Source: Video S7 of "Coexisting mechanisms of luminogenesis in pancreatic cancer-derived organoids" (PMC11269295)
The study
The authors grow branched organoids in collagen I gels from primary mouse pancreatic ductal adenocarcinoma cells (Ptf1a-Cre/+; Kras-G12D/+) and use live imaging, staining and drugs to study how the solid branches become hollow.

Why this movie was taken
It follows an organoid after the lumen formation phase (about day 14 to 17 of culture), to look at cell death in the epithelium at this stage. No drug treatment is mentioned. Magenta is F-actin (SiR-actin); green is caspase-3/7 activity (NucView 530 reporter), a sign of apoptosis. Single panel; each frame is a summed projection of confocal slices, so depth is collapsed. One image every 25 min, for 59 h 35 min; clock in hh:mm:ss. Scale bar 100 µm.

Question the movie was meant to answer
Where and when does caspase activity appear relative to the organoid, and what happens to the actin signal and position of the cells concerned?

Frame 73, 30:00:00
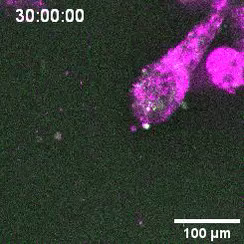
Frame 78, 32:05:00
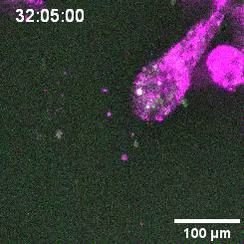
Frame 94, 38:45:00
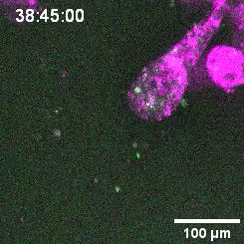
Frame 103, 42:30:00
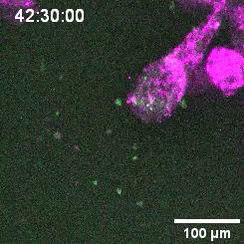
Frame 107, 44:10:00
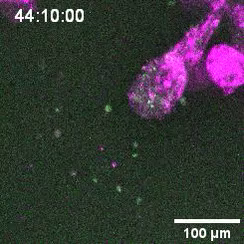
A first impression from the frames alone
A caspase-positive cell stays within the bulb for more than nine hours before basal exit. Seen: this cell turns strongly caspase-positive by 31:40, keeps overlapping F-actin until about 36:15, then becomes an actin-poor point and emerges at 41:15. The tip cell goes from detectable caspase (29:35) to fully outside (30:50) in just over an hour. Known: in many epithelia apoptotic extrusion takes minutes to about an hour. Inference: the slow cell may have lacked neighbour contact, for example inside a lumen, or its neighbours failed to build an effective extrusion ring. Its late exit could be a corpse breaking through the wall. Continuity across the exit is probable, not certain.

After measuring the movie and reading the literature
Dying cell lingers before leaving tumour organoid outward
In a mouse pancreatic tumour organoid, one of three dying cells that were followed switched on its death enzyme, stayed at the outer rim of the wall for about nine and a half hours, and only then came off to the outside; whether it was still held in the wall all that time cannot be seen.

What could not be tested comes first: no slices are published between 31:40 and 40:25, so whether this dead cell sat in the wall or against its outer face for those hours is unknown, and nothing labels the forces on it.

Epithelia usually push out a dying cell soon after its executioner caspases switch on; one monolayer study gives about 60 min as typical. The first reader thought one cell here took over nine hours, perhaps because it was in the lumen and broke through.

The timing holds. An actin-bright patch on the distal flank becomes strongly caspase-positive between 31:15 and 31:40 and stays 10-17 um inside the projected outline through 40:50. At 41:15 it steps to the edge and then moves away. No other green spot competes for the track, brightness is roughly conserved, and the old site empties. Delay: 9 h 35 min. It is 1 of 3 cells followed to release; at least 20 other external green tracks were not traced back. The tip cell took a little over an hour.

The slices the reader asked for partly exist. Supplementary Figure S1E shows a basally expelled cell in two single planes. Its pattern of surrounding corpses fits frame 100 best, so I take it to be this exit, from about 40:50 to 41:15. In the earlier slice the cell lies just inside the outline and about 50 um from the marked lumen. That speaks against the lumen route.

Two measurements speak against a cell firmly held in the wall. At 36:40 it moved 6 um and lost about half its local actin contrast, while the tissue around it did not move. And the cell in Figure 3E, already protruding when its caspase came on, stayed stuck to the wall for about 10-11 h. The late exit may therefore be an already expelled corpse coming unstuck, helped perhaps by the actin-bright protrusion beside it. In the apical movie, 2 of 2 caspase cells also stayed in the branch about 10-11 h, without basal exit.

I put stalled separation at the basal rim at 50%, early extrusion with late unsticking at 38%, a swap of cells at 7%, and a lumen origin at 5%. Failed neighbour contraction remains a guess. The paper shows the exit but not, in what I read, its delay. Stalled extrusion with raised caspase for over 6 h is known in perturbed monolayers. What is left as new is a single long delay before basal release in one unperturbed organoid.

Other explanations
1. Extruded early (at 31:40 or the 36:40 jump), stuck to the outer face, detaching at 41:15. About 38%. For: cell 1 did exactly this for about 10-11 h and a green body on the right wall stays all movie; independent 6-um move with actin loss at 36:40; an actin-bright protrusion appears beside the spot in frames 97-101 as it leaves. Against: at 40:50 the slice puts it just inside a sharp outline; not decisive.
2. Corpse in the lumen that breaks through the wall (first reader's inference). About 5%. Against: spot at the rim, about 50 um from the marked lumen, at 40:50; it barely moves, whereas cavity corpses drift (Fig S2B). A second unmarked cavity nearer the rim is not excluded.
3. Two different cells (swap at 36:40 or 41:15). About 7%. For: the colour and position step at 36:40 without tissue motion. Against: no rival peak nearby, green nearly conserved at exit, the authors' arrow tracks one cell across the exit.
4. Drift, refocus, bleaching or repeated frames: rejected.

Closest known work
Nearest: PMC7810754 (opened, passages): apoptotic extrusion in monolayers typically takes about 60 min; with alpha-catenin knockdown on non-adhesive patches caspase-3 rises yet the extruding area stagnates over 6 h. Same: a stalled caspase-positive cell. Differs: 2D, apical, laser-induced, perturbed. What is left as new: one unperturbed 3D tumour-organoid cell with a 9.5 h delay to basal release.
PMC11269295 (source, opened): same exit in Fig S1E, no delay given.
PMC4337653 (opened, passages): pancreatic cancer cells lacking S1P2 extrude basally; some cells die without extruding. No single-cell delays in the passages read.
PMC9445099 (opened, passages): same organoid system, extrusion into the lumen with apoptosis.
PMC9233712 (opened, passages): caspase precedes extrusion in fly notum.
PMC8664939 (not opened; abstract only): KRas cells leave basally in fish epidermis.

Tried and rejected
Drift or refocus as cause of the 36:40 step: whole-bulb means, bulb registration and spot-masked local registration all flat. Identity swap by competing peak: none found. Lumen origin: disfavoured by Fig S1E. S6 as a prompt-exit baseline: fails, its 2 cells stay for many hours. An upper-flank caspase spot stays at the edge from about 20:25 to about 36:15, then its track jumps near frames 90-91; not counted as followed. Lower interior spots overlap strong magenta, possible bleed-through; not used. The auto-track of the tip cell in a check locked onto an interior spot and was discarded; a check and the pictures were used. The census includes fragments and floaters, so no delay distribution was drawn.

